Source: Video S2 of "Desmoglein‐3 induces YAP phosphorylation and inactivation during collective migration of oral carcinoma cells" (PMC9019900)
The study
The authors compare Hippo-YAP pathway genes and proteins in human oral keratinocyte lines (normal, dysplastic and carcinoma), then use siRNA and overexpression in carcinoma lines to test what YAP, TAZ and the desmosomal cadherin desmoglein-3 do in cell migration.

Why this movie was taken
It is the YAP siRNA condition of a random-migration assay in H157, a human buccal mucosa carcinoma line; a separate movie shows H157 cells given scrambled control siRNA. Cells were transfected with YAP siRNA-1, seeded sparsely, and two days later treated with mitomycin C (3 µg/ml, 3 h) to block proliferation before filming. Single panel, greyscale transmitted-light view with no fluorescent marker described for this assay. The caption gives one frame every 10 min for 24 h, played at 10 frames per second (147 frames in the file); the methods section instead says every 20 min for 16–24 h. 10× objective; no scale bar or clock in the frames shown.

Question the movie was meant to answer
How do sparsely seeded H157 cells treated with YAP siRNA move over about a day, for comparison with control cells?

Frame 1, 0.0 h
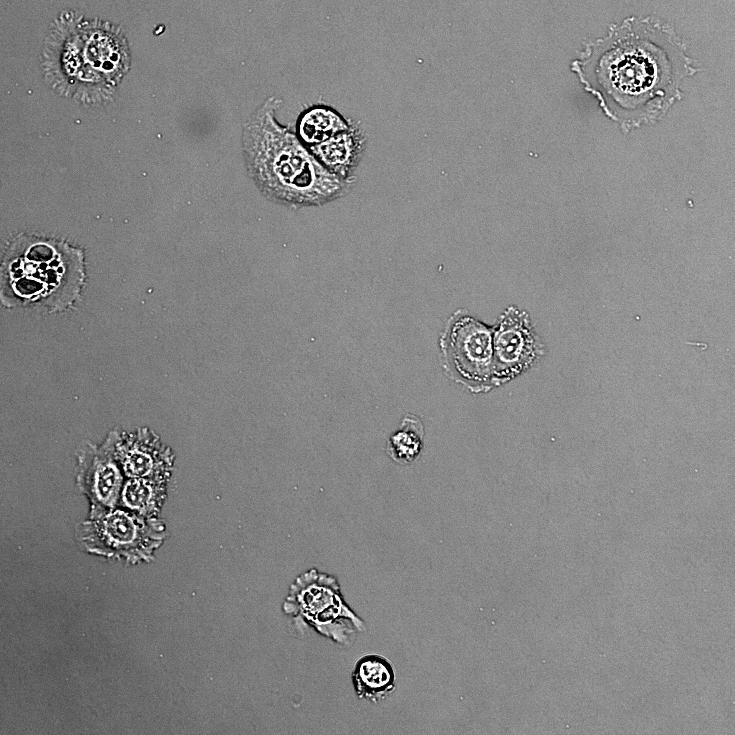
These are H157 oral carcinoma cells, epithelial in origin, crawling on a flat substrate with much of their YAP probably depleted by siRNA, though nothing in this unlabelled view reports YAP levels. A crawling cell pushes out a lamellipodium by actin polymerisation, grips through integrin adhesions and pulls its rear in by actomyosin contraction; net travel requires one front to win. YAP, with TEAD, is known from other work to drive genes for adhesion and cytoskeletal components, so its loss could alter spreading, polarity or persistence. Because mitomycin C blocks proliferation, changes in position should mostly reflect motility rather than growth.

At the start, most cells are attached and spread, as singles or small islands: a doublet and a cluster of four keep close contacts, so cell-cell adhesion, probably including desmosomes, is holding. Many cells extend ruffled or spiky lamellae around much of their free edge, suggesting protrusion without a chosen front; one single cell in the lower part of the field looks more polarised, with a broad ruffled margin opposite tapering extensions. A few cells are rounded and refractile, either weakly attached or stressed. Large vacuoles crowd several nuclei, perhaps stress from transfection or mitomycin. A single frame cannot show movement, nor separate the siRNA effect from normal H157 behaviour.

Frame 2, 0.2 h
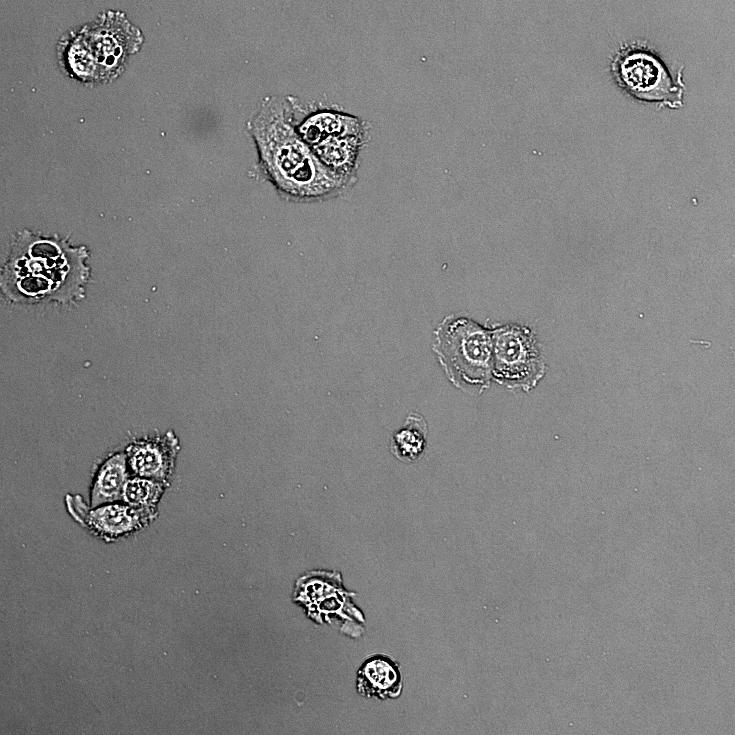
Several cells have pulled in their lamellae within one frame interval, quickly exchanging broad spreading for a smaller, one-sided front. The large single cell at upper right loses about half its footprint and becomes a compact teardrop with a ruffle at one end. The four-cell island withdraws to taut, smooth outer edges while its lowest cell throws out a curved fan. Fast collapse like this probably reflects RhoA-driven actomyosin contraction and adhesion release, with Rac-driven actin assembly confined to the remaining fronts. Fine spikes along some shrunken margins are probably retraction fibres.

The response is not uniform: the doublet spreads further on its outer sides, and the refractile cell in the trio flattens, so its rounding was reversible. Contacts in all the islands hold. Nuclei barely shift once the small field drift is discounted, so this is mainly edge remodelling, not yet travel. In the scrambled-siRNA movie a pair also loses about half its footprint over the same first interval and the large island shrinks by about 15%, so this early retraction is not peculiar to YAP siRNA and may be a response to handling or warming as filming starts.

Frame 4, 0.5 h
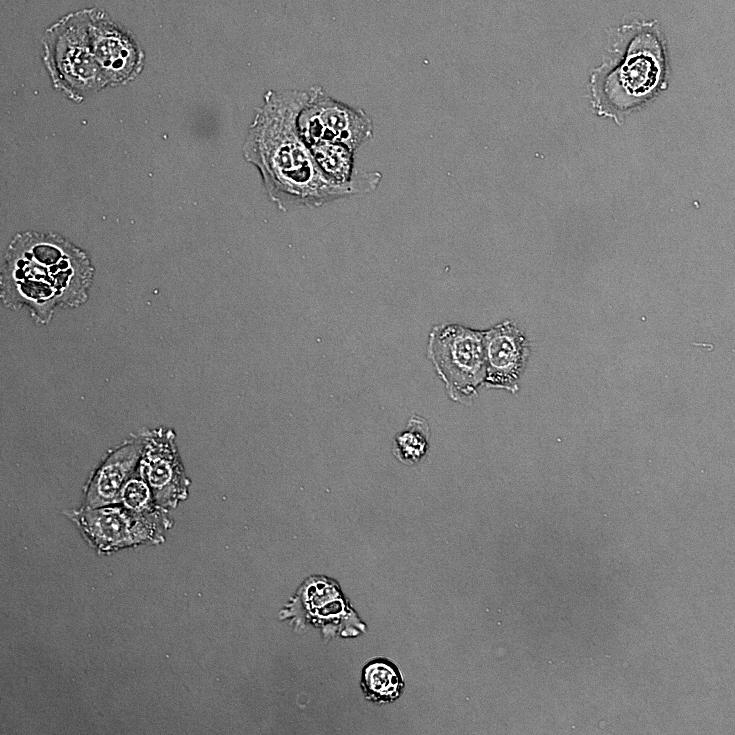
The cells that contracted are spreading again, so the earlier retraction was one phase of a protrusion-retraction cycle rather than a lasting loss of adhesion. The upper-right single cell re-extends a lamella around its whole edge within about 10 min, then keeps it mainly on the side away from its former ruffle; the one-sided front was therefore not stable polarity. The pair at upper left and the four-cell island flatten too, while the island's curved fan disappears. Renewed Rac- and Arp2/3-driven actin assembly, with contractility easing, probably explains this.

Phases differ between cells: the doublet's right-hand cell pulls in its outer skirt and only partly re-extends it, and the large trio cell pushes a tongue beneath and past its smaller neighbour. The lower vacuolated cell shifts among short fans without moving off. Contacts hold and nuclei stay nearly in place, so competing fronts still yield little travel. Whether YAP loss contributes needs the control.

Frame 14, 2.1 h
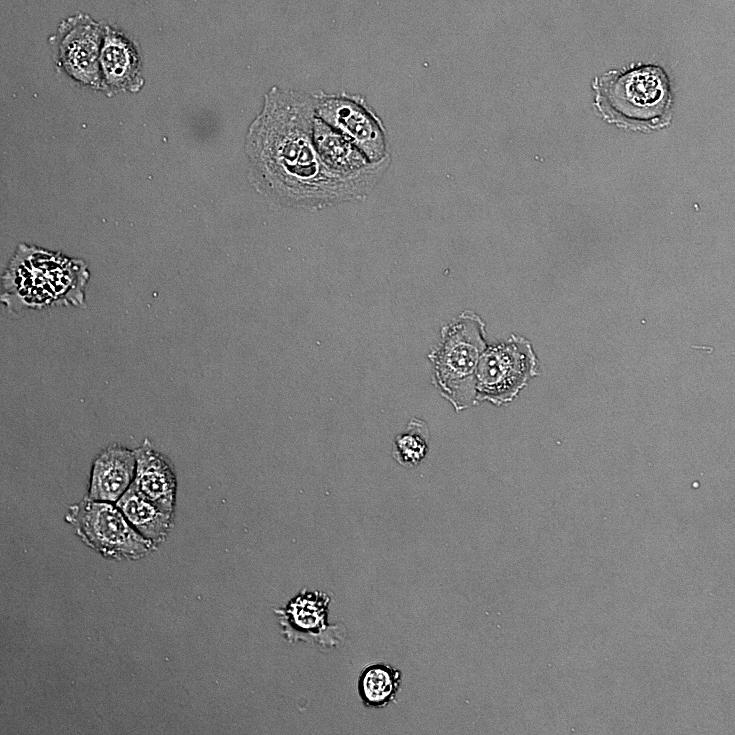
The cells keep cycling their edges, and the clearest net change is inside the islands, where cells rearrange without separating. In the four-cell island, the small enclosed cell widens and reaches the outer edge early on; the four now meet along straighter, sharper borders, suggesting tension shared across cadherin junctions and their actin belts. In the trio, the large cell's narrow tongue broadens into a smooth lamella curving around its neighbours, while the upper neighbour flattens and elongates.

The doublet shifts obliquely after its right-hand cell briefly contracts and respreads. The upper-right cell moves its lamella from side to side, so its nucleus gains little ground; the lower vacuolated cell also makes short-lived fans. The small granular cell stays motionless, so it may be inviable.

Large vacuoles shrink or break into smaller compartments in several cells, notably at the left edge. This suggests reversible endosomal or macropinocytic turnover, weakening the earlier idea of lasting stress, though focus could contribute.

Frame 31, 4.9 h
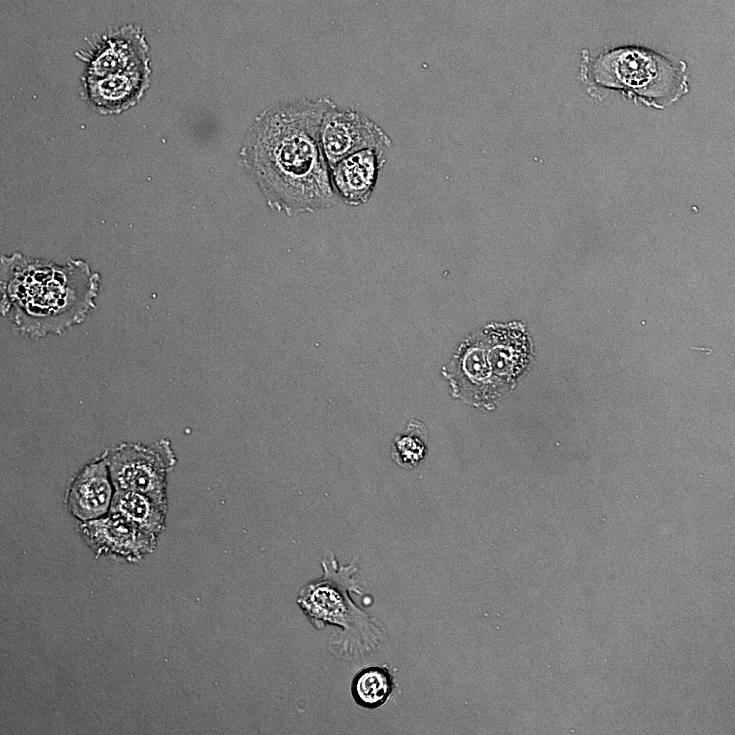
The cells still travel little, but the islands now turn as units, so adhesion converts competing fronts into rotation. The upper-left pair swings roughly a quarter turn, from side by side to stacked. In the trio, the upper small cell slides around the outside to the bottom while its enclosed neighbour gains the top edge; the large cell gives up the lamella that had curved beneath them. The four-cell island turns modestly the opposite way, which argues against a common directional cue. Contacts hold throughout, so junctions, probably cadherin-based, are remodelling under load while each cell's protrusion pushes its partners around. A pair in the scrambled-siRNA movie turns in the same way, so rotation does not depend on YAP siRNA.

Single cells keep changing front. The upper-right cell pulls in its whole skirt at 4.3 h, becoming a compact ball with retraction fibres, and has regrown a full skirt one frame later: complete rounding can be reversed within about 10 min. It ends stretched between two lamellae, its smooth concave upper flank suggesting contractile tension. The lower vacuolated cell sends fans to different sides, partly retracts with rounded blebs, then extends two opposing fans; its body shifts only slightly. The left-edge cell again contains large vacuoles, so their earlier shrinkage was not lasting recovery.

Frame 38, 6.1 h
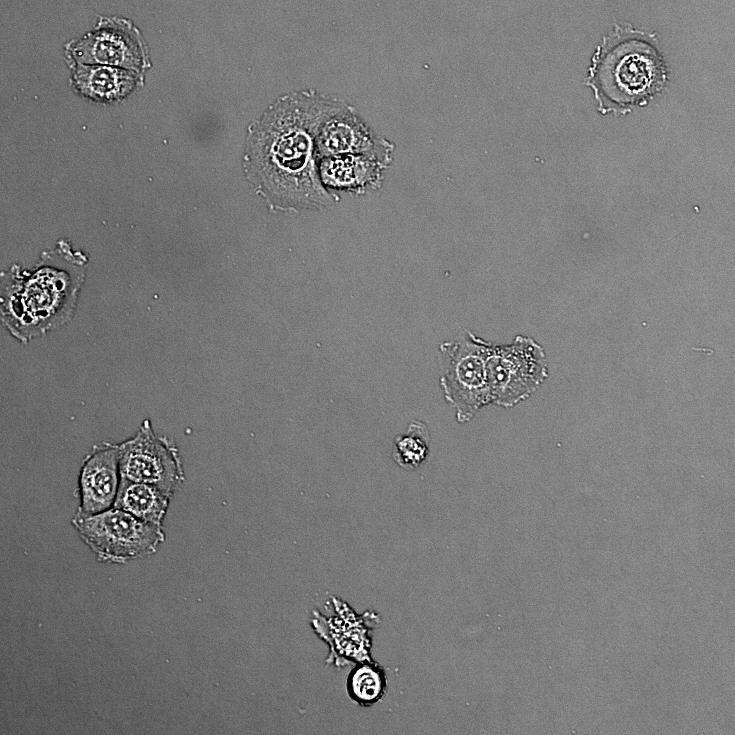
The lower vacuolated cell now makes its first clear net move, because one protrusion finally finds something to hold. It collapses its two fans, stretches briefly into a spindle, then redirects an arm that reaches the rounded refractile cell by 5.8 h. Within about 10 min its body closes in behind that arm, and the contact persists while its free edge stays jagged and retracting. Adhesion at the contact plus actomyosin pulling probably drives this. The rounded cell barely shifts and does not spread, so it acts mainly as an anchor. A chance encounter could explain it without any attraction.

The upper-right cell repeatedly contracts and respreads, passing through one-sided and bipolar shapes before regaining a nearly complete skirt, with little nuclear travel. Rotation in the upper-left pair has largely paused; in the trio, the lower small cell tucks inward and its border with its neighbour levels out. Island contacts hold. Fewer, larger vacuoles in the left-edge cell suggest fusion.

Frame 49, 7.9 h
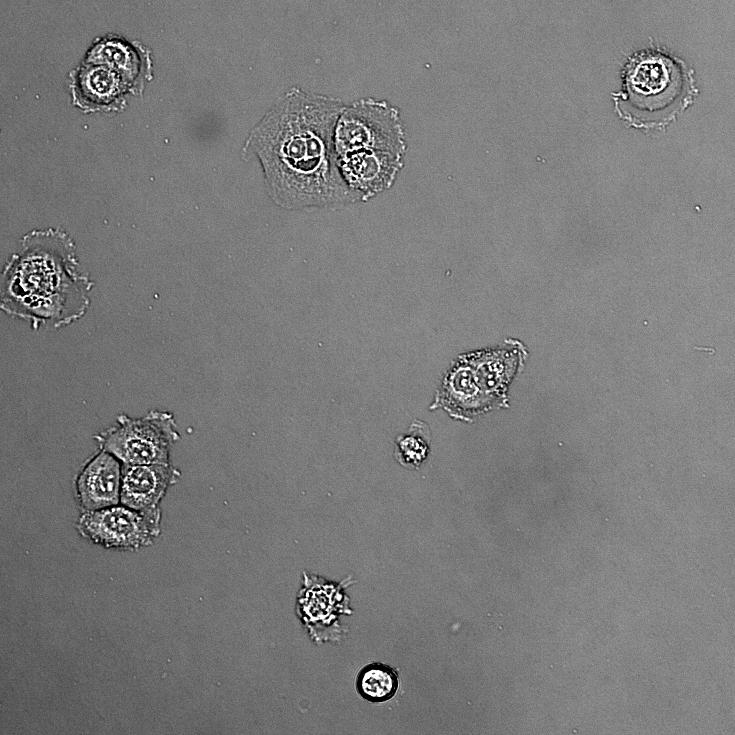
The lower vacuolated cell breaks its contact with the rounded cell and moves back off, so the attachment was load-bearing but temporary. It first lengthens and pushes a tongue past its partner at 6.7 h, then a new fan wins on the opposite side and the link thins to a neck. By 7.2 h that tether has drawn the rounded cell into a teardrop. After release, before 7.6 h, the rounded cell is spherical again and has barely moved, which fits an elastic cortex still anchored to the substrate. The freed cell pulls in its tail and ends compact and spiky, its polarity lost. Contact-triggered repolarisation is possible, as is simple tug-of-war failure.

Island junctions hold. The four-cell island's top and inner cells slide along the left cell, lengthening the inner cell's border with it; the upper-left pair turns slightly further, and the doublet compacts into a lens. The left-edge cell collapses and respreads, its vacuoles now smaller, so the earlier apparent fusion was not lasting.

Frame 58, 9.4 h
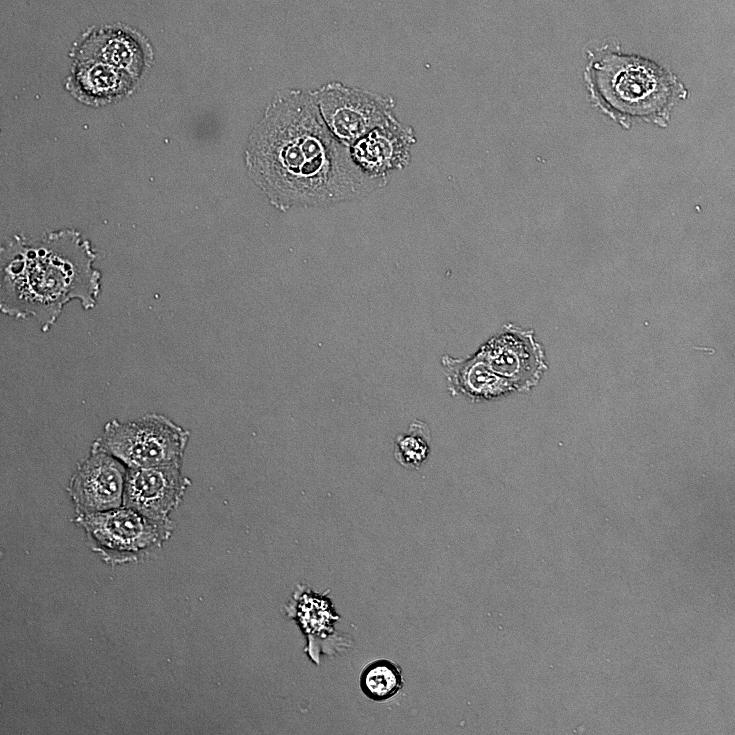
The lower vacuolated cell again fails to turn protrusion into travel, because its fronts do not hold. At 8.2 h it sends a long arm to, or nearly to, the rounded cell, but by 8.4 h the arm is gone and the cell has balled up, its margin blebbing. Fast recoil with blebs suggests weak adhesion under high cortical contractility. Short fans then appear on different sides, leaving its body almost where it began. The rounded cell barely moves, so the repeated reach shows no durable capture.

The trio partly reverses its earlier turn: the lower small cell swings outward and up, its partner slides over the large cell's top, and the large cell's lamella reappears beneath them. Rotation direction is therefore not locked in. The doublet gains a little ground with its right-hand cell leading and the other trailing a short extension, so an attached pair can briefly share polarity. The left-edge cell collapses and respreads twice, its vacuoles again large. All island contacts persist.

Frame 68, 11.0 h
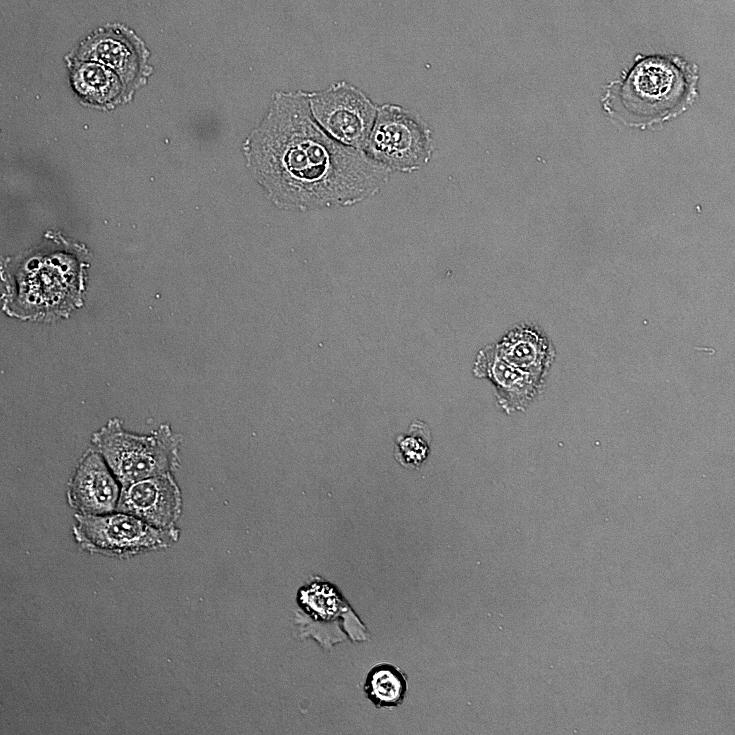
The lower vacuolated cell runs another full spreading-collapse cycle without travelling. By 9.7-9.9 h it pulls between opposing fans; neither wins, and by 10.5 h it is a blebbing ball. Fans then return on one side and, by 11.0 h, on the opposite side. Respreading within half an hour shows that this rounding, like earlier ones, is not death. Actomyosin contractility probably overwhelms short-lived adhesions before any front can mature.

The doublet does better: it draws in its trailing extension, advances modestly and turns steeper as one unit, despite several changes of front. In the trio, the compact right-hand cell spreads outward and flattens, and its vacuoles become fewer and less conspicuous; the large cell's lamella persists beneath it.

Within the four-cell island, the top cell wedges downward, lengthening its border with the left cell and shortening the left-inner border. This reverses the earlier sliding, so these junctions stay adhesive yet remodel both ways. All island contacts hold.

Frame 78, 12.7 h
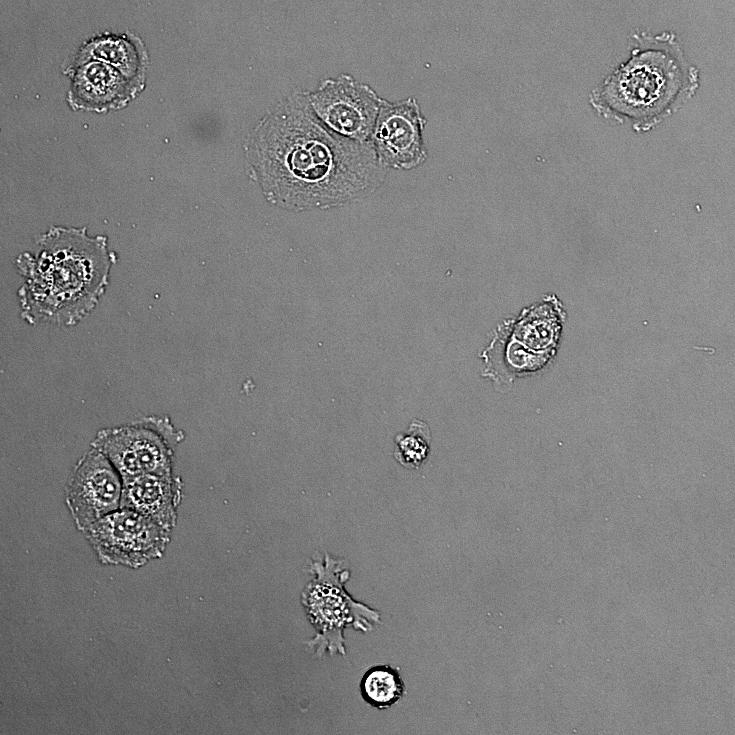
The attached doublet now gets further than any single cell, probably because its junction lets two cells share one front long enough to carry both nuclei. It advances about half a cell width, despite swinging almost flat around 12.2 h and back, and ends tapered at the front with a ragged lamella trailing behind.

Single cells stay limited by front competition. The lower vacuolated cell draws in its fans by 11.8 h, throws out several separate arms by 12.2 h, forms one broad fan at 12.3 h, then splits it into three, with its body nearly in place. The upper-right cell turns its long axis about 90° between 11.5 and 11.8 h, compacts, then respreads. Actin assembly restarts readily in both, so persistent polarity is what seems lacking. The left-edge cell collapses and respreads slightly inward, a small net step.

In the four-cell island the bottom cell shortens and rounds while the left cell spreads down beside it; the trio's right cell narrows. All contacts hold.

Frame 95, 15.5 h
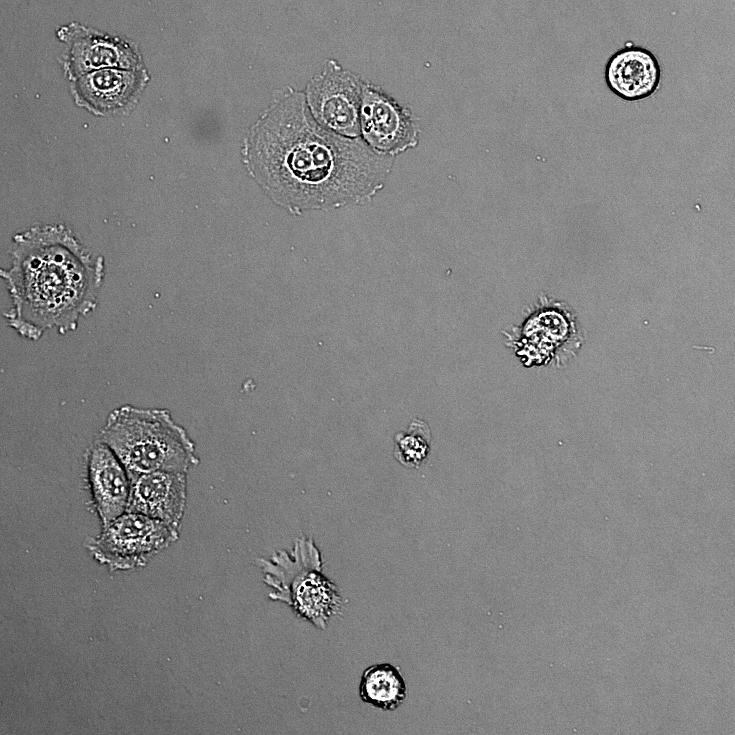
The upper-right single cell switches from cycling its edge to rounding up completely: still spread at 15.0 h and drawing in at 15.3 h, it is a smooth refractile sphere with one small bleb by 15.5 h. Unlike the compact ball it made at 4.3 h, this one is bright, smooth and without retraction fibres. Adhesion disassembly plus a stiffening cortex would do this. Mitotic entry by a cell that escaped the mitomycin block is possible, but no chromosomes are resolved, so detachment or early death also fits.

The doublet loses its shared front by 13.2 h, changes skirts with little further travel, then contracts sharply after 15.0 h, leaving radial retraction fibres. Its lower cell becomes densely blebbed, suggesting cortical hypercontraction or perhaps apoptosis, while the partner stays attached with its nucleus distinct. Earlier blebbing cells recovered, so the outcome is open.

The lower vacuolated cell goes through several fronts, including an arm that stops just short of the rounded cell at 13.3 h, before building one ribbed fan opposite a spiky rear, its clearest polarity for hours, but with little displacement yet. In the four-cell island the left cell narrows late as the top cell spreads; the trio's upper and right cells lengthen their shared border.

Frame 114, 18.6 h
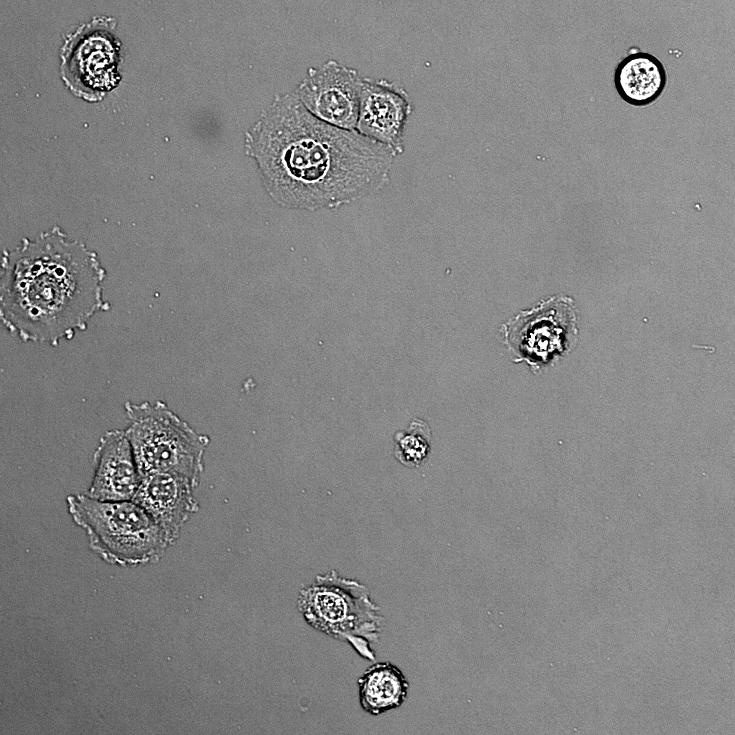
The doublet's blebbing cell does not recover this time. It condenses into a dense, refractile mass by 15.8 h, and by 16.4 h its partner appears to be spreading a new lamella around and probably beneath it. Apoptosis or extrusion is likely, with the neighbour covering freed substrate, although overlap hides the partner's nucleus. In the upper-left pair, still flat at 18.2 h, one cell or both contract abruptly within the next frame into a similar mass with a residual skirt; death or reversible collapse both fit.

The upper-right sphere shows an oblique bar in two successive frames, at 16.4 and 16.6 h, resembling a metaphase plate, which strengthens the case for mitotic entry. It remains one sphere with no furrow, so mitotic arrest, perhaps from mitomycin damage, is plausible.

The lower vacuolated cell loses its ribbed fan within a single frame, by 15.6 h, so that polarity never matured. Its body shifts modestly the other way, toward the rounded cell. It sends an arm that way at 17.1 h and withdraws it, then sends a fan, a thin straight process and a tongue in succession between 18.2 and 18.6 h, none with a clear hold.

In the four-cell island the bottom cell spreads outward beneath the shortening left cell; the trio's right cell moves outward, then tucks back.

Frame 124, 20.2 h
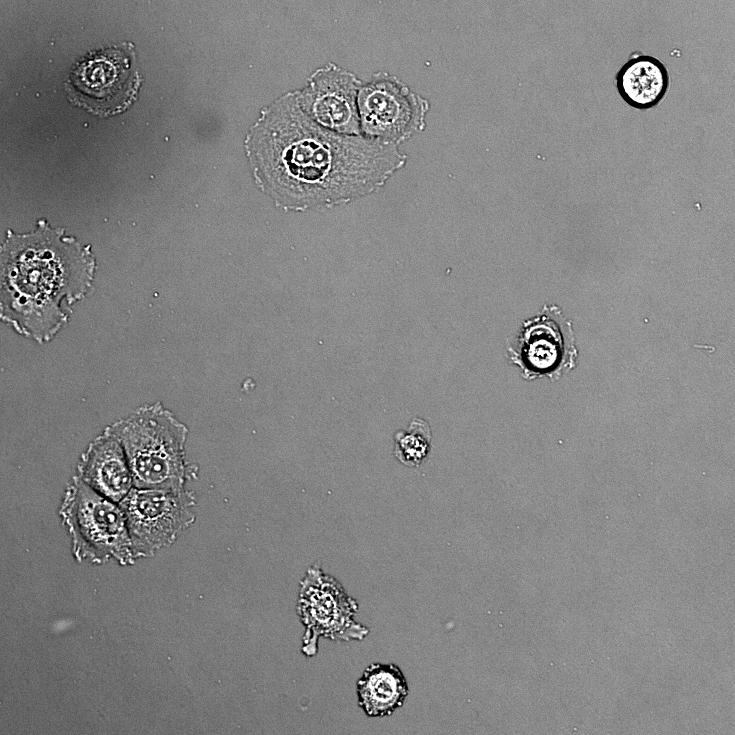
The upper-left pair resolves the earlier ambiguity: one cell was being lost, while its partner survived. The dense, blebbed body slides off the partner by 19.4 h, sits beside it as a clump and is gone by 19.9 h, leaving one flat cell with a clear nucleus. Apoptotic detachment is likely, perhaps from mitomycin or transfection damage, though no death marker confirms it. Their junction, intact for hours, failed with that cell's collapse.

The former doublet goes part way down the same route: its condensed cell becomes a smooth sphere by 19.1 h and shifts to its partner's edge, exposing the partner's nucleus. The partner then respreads around or beneath the sphere, which may still be tethered. The upper-right sphere stays round without a furrow, consistent with arrest or death.

The lower vacuolated cell withdraws its reach, makes a fan, then two arms, with little travel. In the four-cell island the bottom cell turns upright as the inner cell gains outer edge; the trio's right cell spreads outward.

